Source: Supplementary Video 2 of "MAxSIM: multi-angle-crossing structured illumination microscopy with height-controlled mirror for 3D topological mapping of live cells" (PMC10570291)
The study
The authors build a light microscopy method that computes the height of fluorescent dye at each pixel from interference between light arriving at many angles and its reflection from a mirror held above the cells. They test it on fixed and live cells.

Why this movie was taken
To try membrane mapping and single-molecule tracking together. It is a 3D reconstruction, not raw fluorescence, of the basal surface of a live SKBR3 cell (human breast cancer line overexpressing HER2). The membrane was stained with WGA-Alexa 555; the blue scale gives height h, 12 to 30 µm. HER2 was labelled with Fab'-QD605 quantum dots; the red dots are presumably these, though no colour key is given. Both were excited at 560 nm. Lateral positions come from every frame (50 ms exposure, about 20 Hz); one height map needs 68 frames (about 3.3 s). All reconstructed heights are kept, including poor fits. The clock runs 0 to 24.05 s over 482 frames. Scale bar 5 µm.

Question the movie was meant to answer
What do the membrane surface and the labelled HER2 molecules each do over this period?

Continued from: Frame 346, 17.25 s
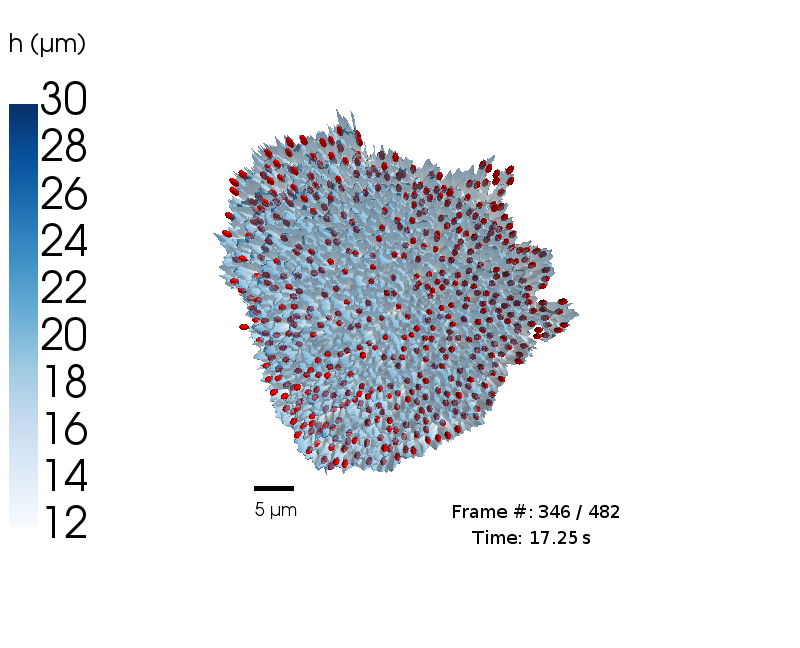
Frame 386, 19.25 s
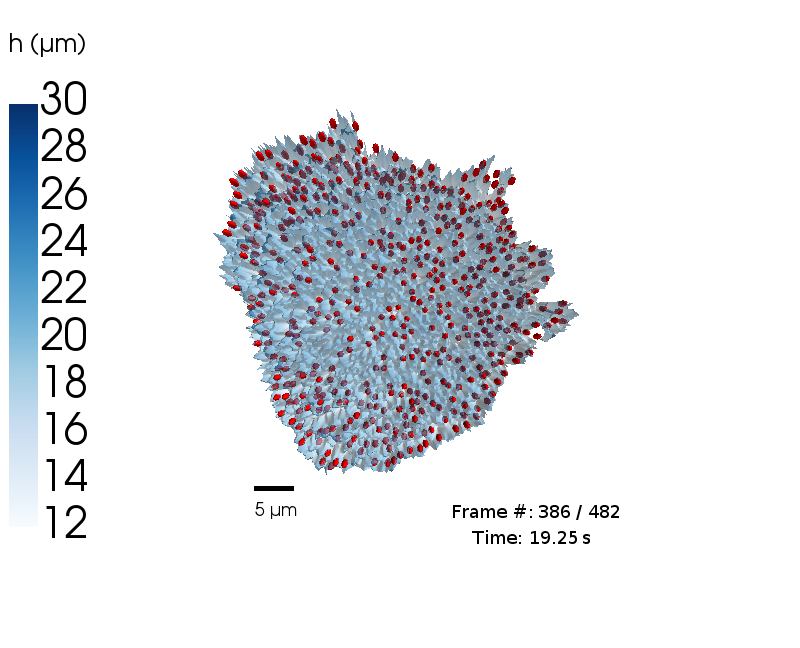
HER2 on the basal surface still divides into positions that turn over and scattered sites that persist, at the margin and in the interior alike. The inner site of the notched corner carries a putative marker, within a few tenths of a micrometre of the same place, at nearly every moment of these 2 s, and so does the site near the cell centre. Repeated coincidence is unlikely to explain that, so held receptors or dots stuck to glass fit better. The corner's outer neighbour flickers and is bare at 19.25 s, while the upper protrusion's spikes regain markers intermittently, with both marked now. The lateral cleft also stays occupied.

The marker outside the opposite margin returns to the same spot at 17.45 and 17.80 s. Repeated return makes a one-off false detection less likely and favours a blinking dot at a fixed place, either stuck to glass or on membrane that this map draws too short. It therefore supports the view that the mapped edge is not the true edge there.

The other interior markers show no net flow or lasting gathering, and the sixth membrane map is simply being reused.

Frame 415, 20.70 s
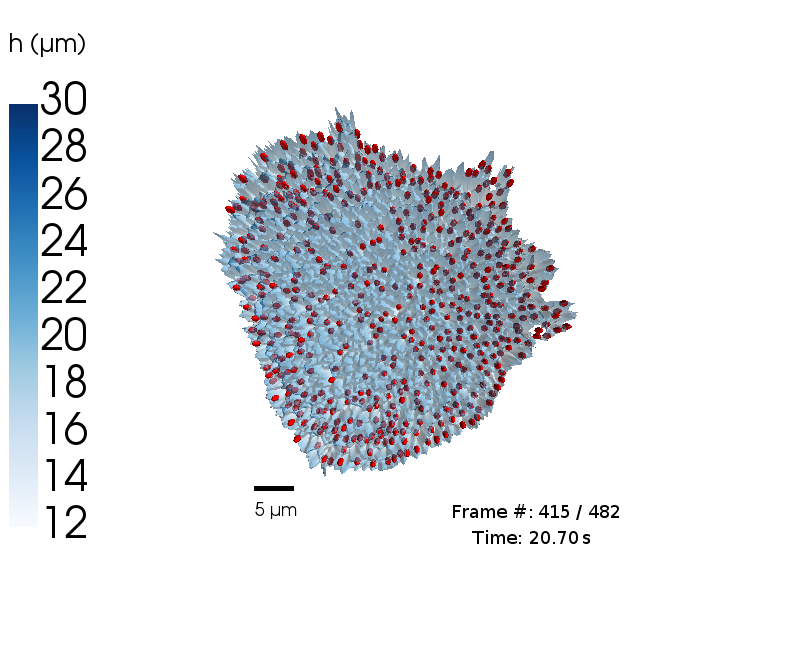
The mapped basal membrane is locally reshaped once more while the cell holds its footprint. The blunt lobe above the lateral protrusion looks trimmed at its upper corner by less than a micrometre, and small spikes sharpen along the upper and opposite margins. Local actin turnover could do this, but the step appears only between 20.65 and 20.70 s, when the seventh height map is due, and the spikes point away from the cell centre as projected heights do, so its timing and reality remain uncertain. The upper protrusion's paired spikes return within a few tenths of a micrometre. Something there is fitted as tall twice, through real relief or a repeated fitting bias; it is not evidence of protrusion along the glass.

HER2 detections at those spikes come and go even on the unchanged sixth map, favouring blinking or missed detection. Putative markers persist at the notched corner, the lateral cleft and many interior sites through the new map, so these sites do not depend on one reconstruction; held receptors and stuck dots remain indistinguishable. Turnover elsewhere continues without net flow or lasting gathering.

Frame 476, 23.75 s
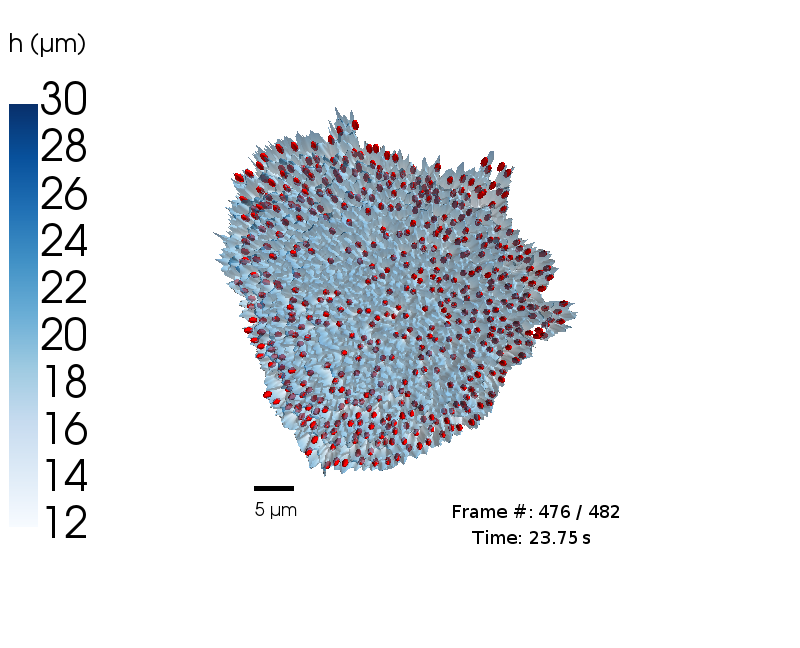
HER2 holds fixed sites in the interior as firmly as at the margin. Near the cell centre, a putative HER2 marker sits within half a micrometre of the same place in every frame of these 3 s, as it has in about 98% of frames since the start, while most surrounding patterns are lost. A receptor held by the cortex or an endocytic structure could do this, but so could dots stuck beneath the cell; because a single quantum dot normally blinks, a site that hardly ever goes dark more likely holds several dots.

The lateral cleft remains occupied throughout. At the notched corner, the marked position seems to shift by one to two micrometres between moments, but two fixed sites lie that far apart there, each marked in about three quarters or more of the frames. Their alternation explains the shift without any receptor moving, so held receptors are not ruled out. The upper protrusion's spikes are still marked intermittently.

Local crowding fluctuates without net flow or bulk loss. The seventh membrane map is unchanged, and an eighth would fall just after the movie ends, so membrane motion remains untested here.

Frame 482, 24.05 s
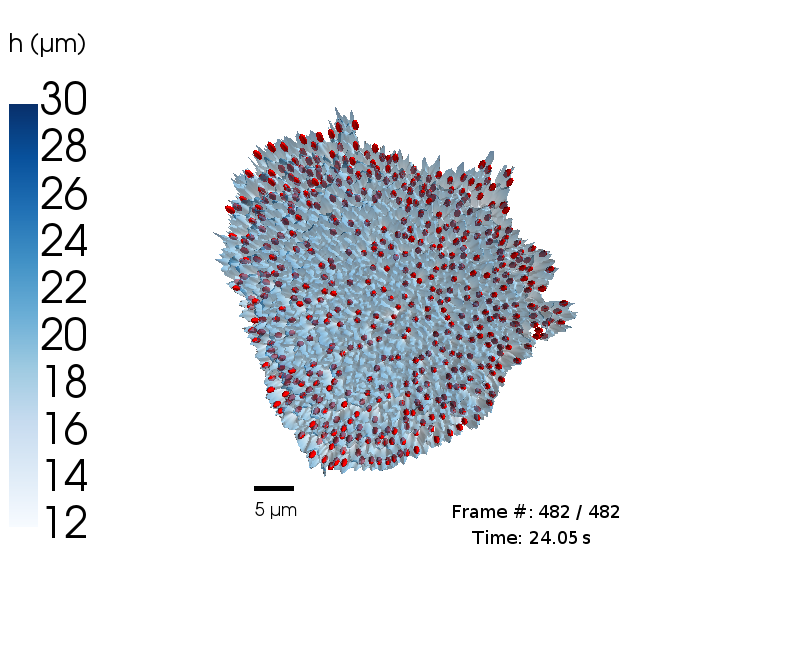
HER2's real diffusion is probably slower than this basal surface makes it look. Over 0.3 s, a receptor diffusing at about 0.1 µm²/s would typically move only 0.35 µm, well under the marker spacing, yet about three fifths of interior markers are not found again in place even in the next 50 ms frame, beyond coincidence. Blinking and missed detections therefore probably dominate this turnover, so it cannot show how freely most receptors move. Part of it follows the changing illumination: marker patterns 3.45 s apart, the period of one height map, match slightly better than patterns a little closer or farther apart in time. The other two fifths stay put from frame to frame, and some have done so since the start.

The lateral cleft keeps its tight group of putative markers throughout, as do the site near the cell centre and others in the interior. All fit held receptors or dots stuck to glass. At the upper protrusion, the marker sits about a micrometre lower from 23.90 to 24.00 s and is back by 24.05 s, which fits alternating detections better than one receptor's movement.

The seventh membrane map is unchanged as the movie ends. Over 24 s, the cell shows no net spreading or retraction, and HER2 no collective flow or bulk loss; finer edge changes remain inseparable from fit error.

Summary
HER2 is a ligandless receptor tyrosine kinase that signals by pairing with its relatives. In other work, the monomer diffuses at about 0.2 µm²/s and a sizeable fraction is immobile [PMC8217238]. Here, about 430 putative HER2 markers cover the basal surface of a spread SKBR3 cell from 0 to 24.05 s. About three fifths of interior markers are not found again in place 50 ms later, too fast for receptor diffusion alone, so quantum dot blinking, missed detections and the changing illumination probably dominate. The rest stay. At least 58 sites, most of them inside the cell, are marked within half a micrometre in over 80% of frames (chance gives at most 40%), including one near the cell centre marked from start to end; the cleft at the base of the lateral protrusion is also marked in nearly every frame. Held receptors, receptor clusters or dots stuck to glass could explain them.

The membrane, outlined by WGA on surface glycoproteins, keeps its footprint. Its edge and relief change in single steps at 3.45, 6.90, 10.35, 13.80, 17.25 and 20.70 s, when new height maps enter. Marginal spikes point away from the cell centre because they are heights seen in perspective, so their lengthening is a change in fitted height, not membrane extended along the glass.

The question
The movie answers partly. At cell scale, the membrane neither spreads nor retracts (mapped area within about 1% at 0.00, 10.35 and 24.05 s), and HER2 shows no collective flow, lasting gathering or bulk loss. Finer membrane motion is unresolved: edge changes appear only when maps change (3.40 to 3.45, 10.30 to 10.35, 17.20 to 17.25 s), and the unchanged intervals reuse one map.

HER2 behaves as at least two populations: one part stays at fixed sites for the whole movie, and the other loses its positions within frames to seconds. Without trajectories, and with markers only 1 to 2 µm apart, the frames give no diffusion rate, true mobile fraction or evidence of dimers. The fixed sites (cell centre and cleft at 0.00, 5.05, 10.35, 17.25 and 24.05 s) show immobility, but not its cause.

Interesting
First, HER2 markers stay denser toward the lateral protrusion and along much of the margin than in the opposite interior (about 0.37 against 0.27 per µm² between the two interior sides). HER2 is enriched in actin-rich ruffles of SKBR3 cells [PMC7344305], or large dots may reach the adhered centre poorly, as outside-bound dots did in another study [PMC7279600]. I am fairly sure of the pattern, but not its cause. Labelling with a small dye or a HER2-GFP fusion, normalized to a membrane dye, would test this.

Second, some fixed sites, such as the one near the cell centre and the lateral cleft, almost never go dark, although a single quantum dot blinks. They may hold several dots, as a HER2 cluster or endocytic site would; focal adhesions are unlikely, since HER2 is depleted there [PMC7279600]. Persistence is nearly certain; clustering is a guess. Imaging with a clathrin marker, plus dots on HER2-negative cells to measure sticking, would separate these.

Third, fixed sites shift between maps mainly toward or away from the cell centre, more so near the margin, as projected height errors would make them. Micrometre changes in the spikes are therefore weak evidence for filopodia. A straight-down view without perspective, repeated on fixed cells to measure fit error, would show what membrane motion is left.

